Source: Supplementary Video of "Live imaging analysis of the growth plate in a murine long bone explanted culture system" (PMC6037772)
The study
The authors culture ulnas dissected from day-17 mouse fetuses, film the distal growth plate cartilage by two-photon microscopy, and follow chondrocyte behaviour in its zones, with or without C-type natriuretic peptide (CNP, 10^-7 M).

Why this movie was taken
It is the paper's only video, showing the explant system and the tracking of a single cell. The mice carry CAG-EGFP, so almost all cells express EGFP (shown in grey); dark gaps between chondrocytes are extracellular matrix. Two explants are side by side; no treatment labels are visible, but left is probably vehicle and right CNP (inferred from the text and figure order). The bone is held at its calcified shaft in an agarose groove. The red arrowhead marks one tracked chondrocyte of the proliferative zone, the green line its full trajectory (drawn in advance), and the "x" with red "1" its starting point. The text gives an 18 h period; 19 frames suggest one per hour, with no printed clock. Original pixels were 0.994 µm; there is no scale bar.

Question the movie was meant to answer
How do the growth plate and a chondrocyte within it behave over time in culture, and does this differ between the two explants?

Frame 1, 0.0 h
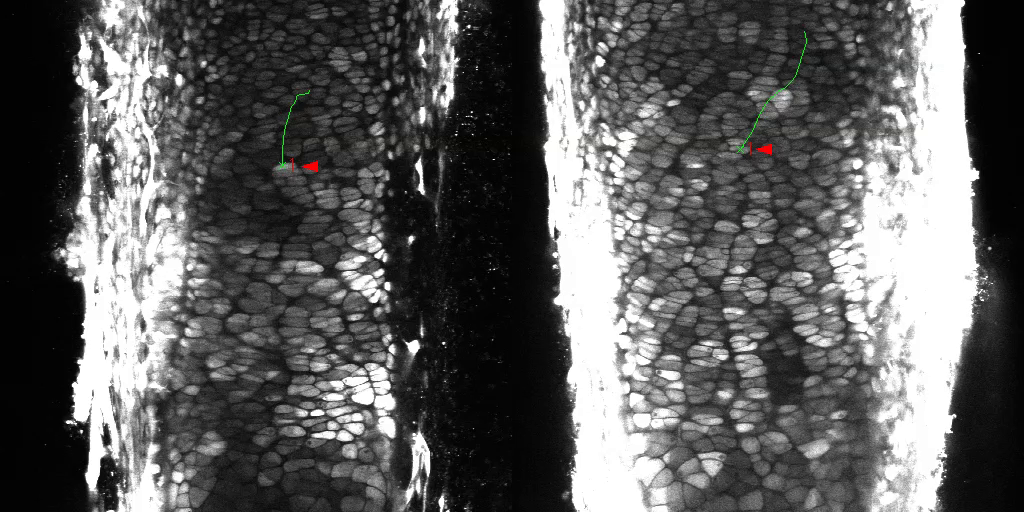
The distal ulna lengthens through its growth plate, where chondrocytes divide, stack into columns, secrete matrix and finally swell. Small, rounded resting-type chondrocytes lie toward the epiphysis. Below them, flattened proliferative cells form short piles, clear in the close-up, where thin septa separate closely apposed cells that are probably recent daughters. Nearest the shaft, larger, rounder cells mark the onset of hypertrophy. Dark seams between cells are the collagen- and proteoglycan-rich matrix, and the intensely EGFP-positive sheath along the flanks is the perichondrium, thinner and partly separated from the cartilage on one side of the left explant.

Because the calcified shaft is anchored, division, matrix deposition and swelling below a cell should together carry it toward the epiphysis. The marked proliferative chondrocyte therefore reports growth accumulated between it and the shaft, rather than active crawling. The pre-drawn paths run epiphysis-ward and the right one is longer, but that displacement has not happened yet.

In other work, CNP acts through NPR2 and cGMP to restrain FGFR3–MAPK signalling, promoting matrix production and hypertrophy. The experiment asks whether it speeds growth here, with the right explant probably the treated one. At the start, both plates look intact and zoned, with cells varying in EGFP level.

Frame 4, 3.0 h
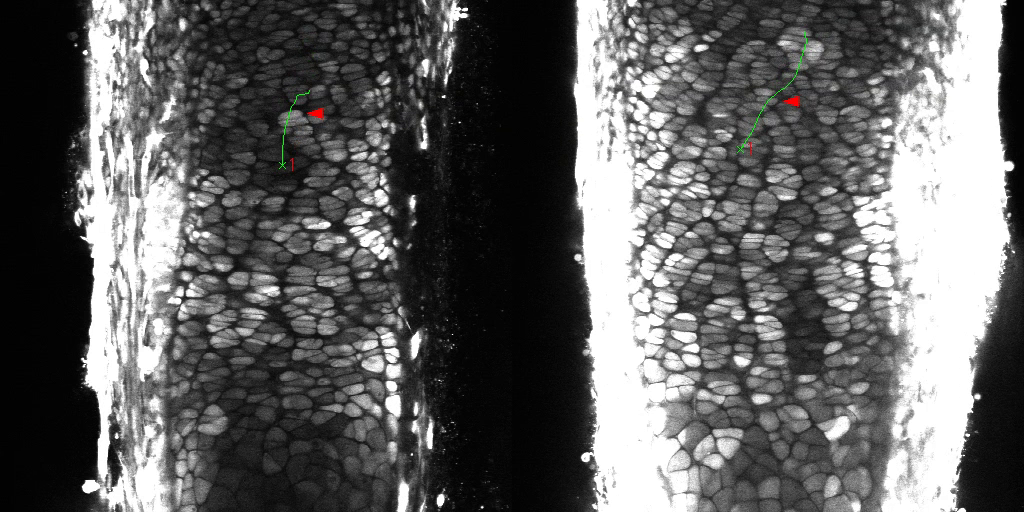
Both growth plates are lengthening by internal expansion, which carries the proliferative chondrocytes toward the epiphysis as a coherent tissue. In the right explant, taking the original pixel size, large cells near the shaft rise about 15–20 µm, lower piles about 30 µm, mid-column cells about 40 µm and the tracked cell 48 µm. The left shows a similar gradient. Simple sliding would move every level equally, so the tissue itself is stretching, most steeply where the lower piles meet the large cells. Matrix deposition and cell enlargement there probably push the upper cells along, but both plates also widen by about 3–6%, so swelling in the medium may contribute. The tracked right cell keeps pace with a strongly EGFP-positive neighbour ahead of it, which argues against crawling. Its sideways component follows the perichondrium, so the explant is probably bending or drifting.

The left cell has climbed slightly further than the right one (53 µm), already about two-thirds of its full path. The right explant therefore shows no early advantage, and its longer path must arise later. Piles keep their arrangement, and I cannot identify a clear division. Dimming of the lower left cells could reflect a focal shift.

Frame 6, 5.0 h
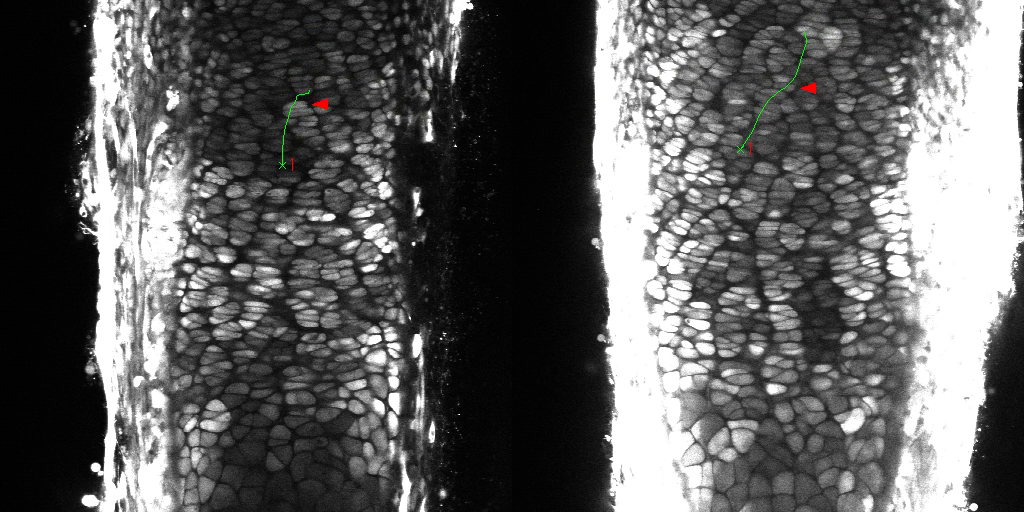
Both growth plates still carry their cells toward the epiphysis, but much more slowly. The tracked chondrocytes now climb at under half their average hourly rate of the first 3 h, and they slow further within this interval. The stretch inside the plates drops too, from roughly 8–9 µm/h to about 2.5 µm/h on the right and 4.5 µm/h on the left. A change in matrix synthesis or hypertrophy would probably not act that abruptly, so the fast start may have included rehydration or settling of the explant as well as growth.

In the right explant, large cells near the shaft rise about half as far as the tracked cell, the mid-column piles rise nearly as far as it, and all levels shift sideways by similar amounts. About half of the climb is therefore bulk lift, bending or expansion below the field, with the rest coming from stretch in the lower piles. In the left explant the large cells rise only about a fifth as far as the upper cells, so most of that climb is internal stretch.

The right cell advances slightly more than the left, bringing their total climbs about level. Piles keep their order, with no clear division. Lower left cells regain some signal, supporting a focal cause for their earlier dimming.

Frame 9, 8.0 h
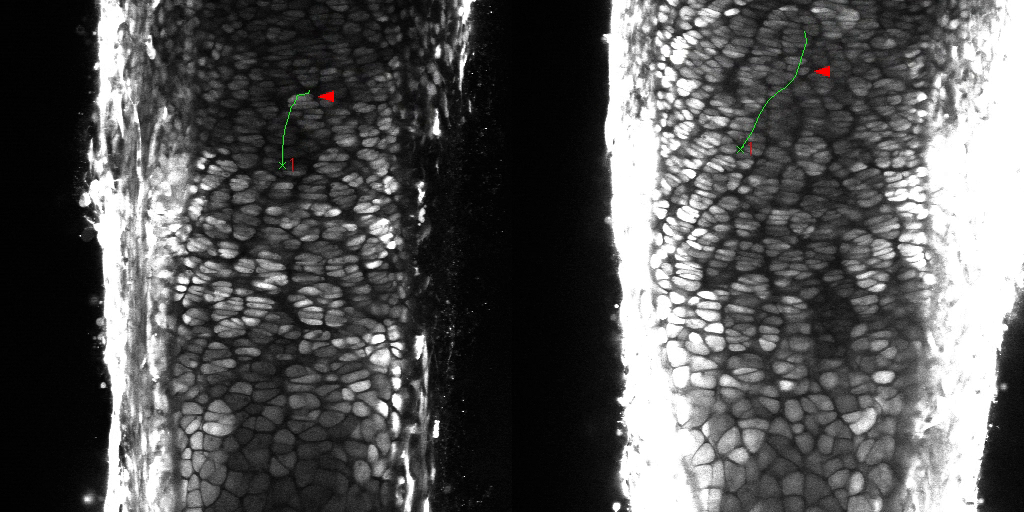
The right growth plate is now lengthening faster than the left. Its tracked chondrocyte climbs steadily, covering roughly twice the left cell's distance, and is now clearly ahead, while the left cell has little of its lengthwise path remaining. The difference in growth is smaller than that ratio, because large cells in the left plate now slip slightly shaftward. From tracked cell to large cells, the right plate stretches about 5.4 µm/h and the left about 4 µm/h. If the right explant did receive CNP, this is the expected direction, but one explant of each cannot establish an effect.

In the right explant, the large cells near the shaft shift sideways but hardly rise. Cells just above them rise slightly, the column piles more, and the tracked cell most. The bulk lift of the previous interval has therefore given way to stretch within the plate, arising across the columns and most steeply in the lowest piles. Matrix deposition and gradual cell enlargement probably drive it. Sideways motion at every level still suggests bending or drift.

Some right piles dim and others sharpen, consistent with a focal shift, so I cannot confirm any division.

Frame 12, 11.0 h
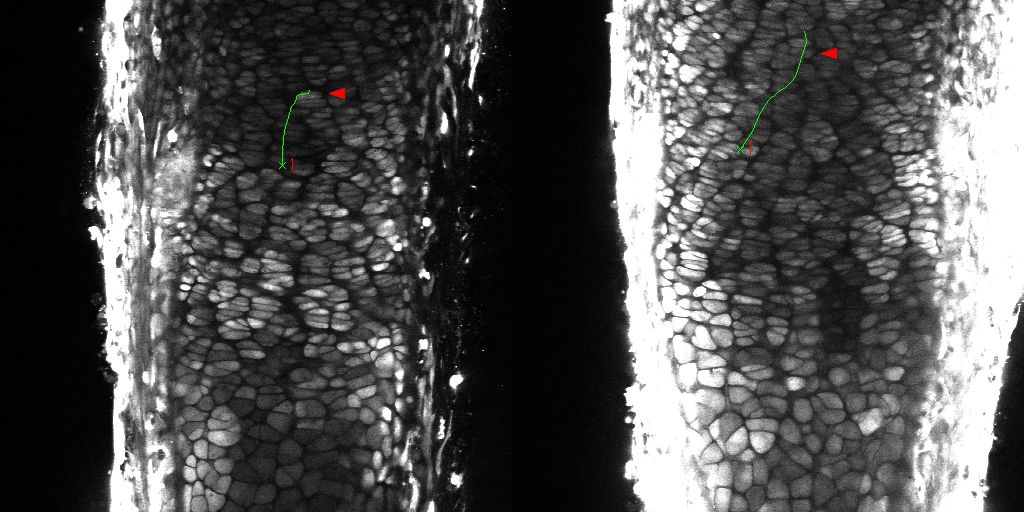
Both growth plates keep lengthening, the right faster. The right tracked chondrocyte climbs in every hourly step, about 18 µm in all and roughly six times the left cell's distance. The left cell's near stall does not mean that growth has stopped, because large cells below it move about 9 µm shaftward. The distance between tracked and large cells therefore still grows by about 4 µm/h on the left, against nearly 6 µm/h on the right. The left explant is probably sliding or tilting toward its shaft while it stretches.

Growth is graded in both plates. On the right, large cells barely rise, lower piles rise a little, the next piles further, and the tracked cell most. Nearly half of the stretch falls in the short region where flattened piles give way to large cells, and several cells there look taller and rounder. Cell enlargement at the start of hypertrophy probably adds most at that level, with matrix and smaller volume gains along the columns above.

Both tracked cells also shift sideways. In the right explant the cells near the shaft shift further than the tracked one, which fits slight tilting or bending. New outlines in some right piles could be divisions, but neighbouring cells change focus too. The contrast fits CNP on the right without proving it.

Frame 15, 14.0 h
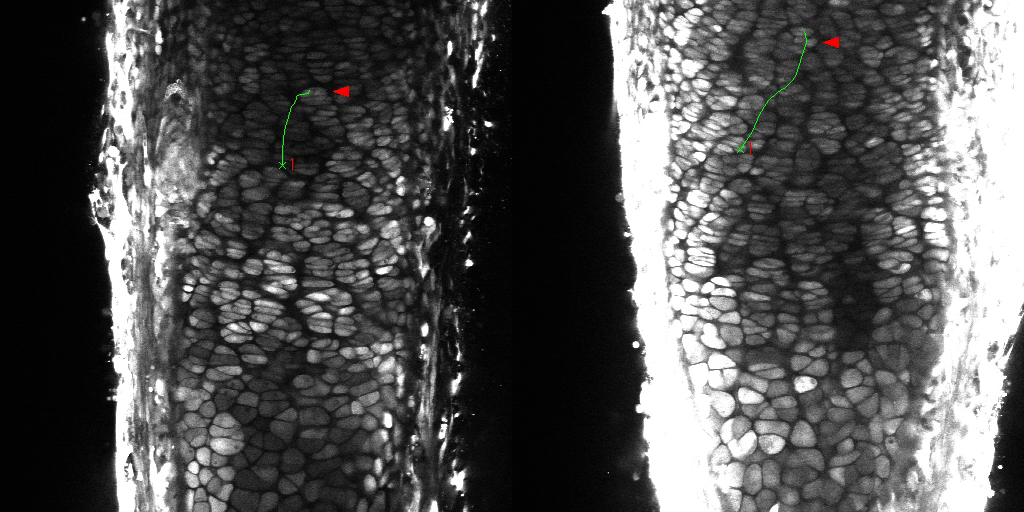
The right growth plate keeps lengthening but has slowed: its tracked chondrocyte still climbs every hour, at about 3.5 µm/h instead of about 6 µm/h in the previous interval. The left cell climbs only about 2 µm in the whole interval. In the right plate, large rounded cells near the shaft slip about 2 µm shaftward, lower piles rise modestly and the tracked cell rises most, so growth still accumulates along the columns. A strongly EGFP-positive cell at the base of one right pile becomes visibly larger and rounder, which suggests that cells at this border are swelling as they begin hypertrophy, although a focal shift may exaggerate it.

The right explant's shaft end swings sideways much more than the tracked cell, so the explant is tilting or bending further. Tilt alone does not explain the climb, because a large cell almost directly below the tracked one stays nearly level.

In the left plate, large cells slip about 8 µm shaftward while the tracked cell hardly moves. The distance between them grows by about 4 µm/h, close to the right plate's rate of nearly 5 µm/h, so the tracked cells greatly exaggerate the difference between explants. One strongly EGFP-positive cell near the right shaft dims while others sharpen, which suggests a focal change; death cannot be excluded. I see no definite division.

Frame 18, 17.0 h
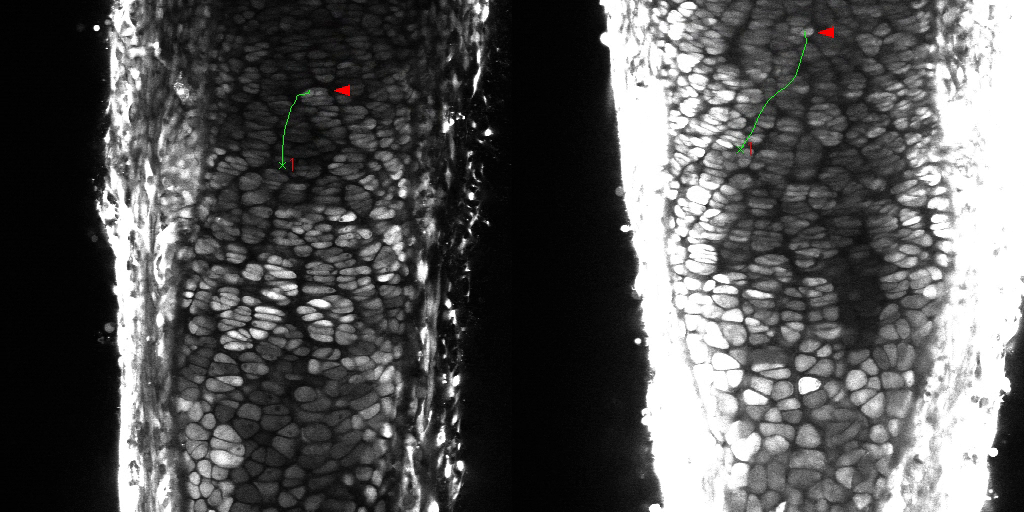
Both growth plates keep elongating, and by internal stretch the left is now at least equal to the right. The right tracked chondrocyte climbs about 10 µm, as in the previous interval and more slowly than before 11 h. Its large cells near the shaft stay nearly level, lower piles rise a little, upper piles more and the tracked cell most, so matrix deposition and cell volume gains along the columns probably still add up.

In the left plate the tracked cell is almost stationary, but large cells below it move shaftward by more than the right tracked cell climbs, in every hour of the interval and slightly faster each time. The distance from tracked cell to large cells grows by about 5 µm/h on the left and 4 µm/h on the right. Cells between them move by intermediate amounts, as expected if the left plate is lengthening while its shaft end slides or tilts away. The left cell's stall therefore reflects how the explant is moving, not a plate that has stopped growing. The movie cannot establish a CNP effect from these climbs.

In the right plate, one large cell dims as its neighbour brightens, which fits focal drift. Piles keep their order, and I see no definite division.

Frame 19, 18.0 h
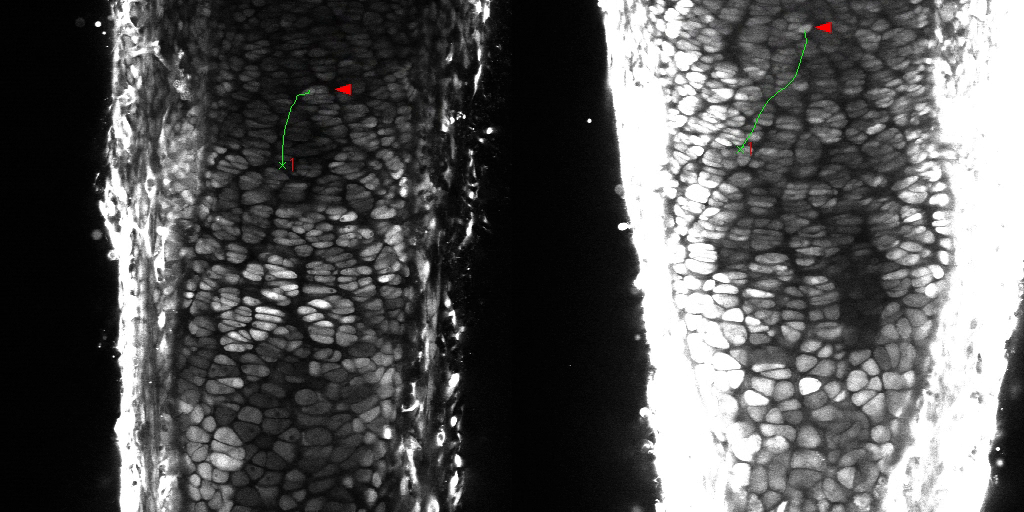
Both growth plates are still elongating at the end of the recording. On the right, the tracked chondrocyte climbs again, column piles rise by a smaller amount and large cells near the shaft stay almost level, which keeps the gradient expected if matrix and cell volume are added along the columns. Upper cells shift sideways one way and the lowest cells slightly the other, so a little tilt persists.

In the left plate, the tracked cell climbs only about 1 µm, but large cells below it move another 3 µm shaftward and the piles between move by intermediate amounts. The stretch seen at 17 h therefore continues at much the same rate, about 5 µm/h against about 4 µm/h on the right, which fits sustained growth better than a brief slip.

Over 18 h, the right cell has climbed roughly 1.6 times as far as the left. The tissue from tracked cell to large cells, however, has lengthened by nearly the same amount in both, about 30%. The longer climb on the right therefore mostly reflects different movement of the two explants, and it does not show a CNP effect. Chondrocytes keep their pile order, with no definite division, so the visible elongation comes from expansion without cell rearrangement.

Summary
The ulna lengthens as proliferative chondrocytes form columns, then secrete matrix and enlarge toward the shaft, pushing the cells above them toward the epiphysis. From 0 to 5 h both explants carried their tracked chondrocytes upward about equally. The left completed roughly four-fifths of its climb and the right about half, probably partly through settling, rehydration or bulk movement. From 5 to 18 h the right cell kept climbing, more slowly after 11 h, while the left nearly stopped by 11 h.

Both plates nevertheless stretched throughout. On the right, large cells near the shaft stayed almost level after 5 h while higher cells rose progressively more. On the left, the tracked cell held still while piles below it moved progressively shaftward and large cells moved most, right up to 18 h. This is stretch combined with a shaftward slide or tilt of the explant. In both plates the lowest piles, next to the large cells, stretched most. Piles kept their order, and I saw no definite division or crawling.

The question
The movie answers this partly. It clearly shows living, zoned plates that carry a chondrocyte epiphysis-ward and lengthen for 18 h (compare 0, 5 and 18 h). The right cell climbed about 1.6 times as far, and the gap arose after 5 h.

That ratio does not measure growth. From tracked-cell level to the large cells, both plates lengthened by about 31% over 18 h. The left stretched more from 0 to 5 h and again after 14 h, the right from 5 to 14 h, mainly before 11 h. The right plate also widened slightly more at most pile levels. Tilt and focal drift limit fine comparison. With unlabelled treatments and one explant on each side, the movie shows no overall difference in lengthening of this segment and cannot demonstrate a CNP effect. Growth nearer the shaft, outside the field, is not measured. In mouse tibia culture, CNP acted largely by expanding the hypertrophic zone [PMC1847438].

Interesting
First, the zone of large, rounded cells extends toward the epiphysis in both explants. The tissue between the lowest piles and the large cells lengthens by about 60% while widening by only about 4–10%, and its flattened cells become taller and rounder. One strongly EGFP-positive right cell roughly doubles its outline area. Column cells are probably starting hypertrophy. Confidence is moderate, because focal shifts alter outlines. Volume tracking in z-stacks with a Col10a1 reporter would test it.

Second, columns lengthen without obvious divisions among hundreds of cells. In chick cartilage, matrix and cell volume, not division, explained elongation [PMC4403347], whereas two-photon imaging of mouse fibula explants did capture divisions and daughter-cell rotation [PMC10444880]. Hourly single-plane imaging may simply miss mitoses here. Confidence is high that none is clear, but low that none occurred. A histone reporter filmed every few minutes, with EdU labelling, would distinguish these.

Third, a weakly EGFP-positive patch persists within the right columns from 0 to 18 h and travels with the tissue. It may hold low-expressing or damaged cells, or extra matrix. Its persistence is fairly certain, its cause unknown. Deeper stacks with nuclear, viability and matrix stains would resolve it.

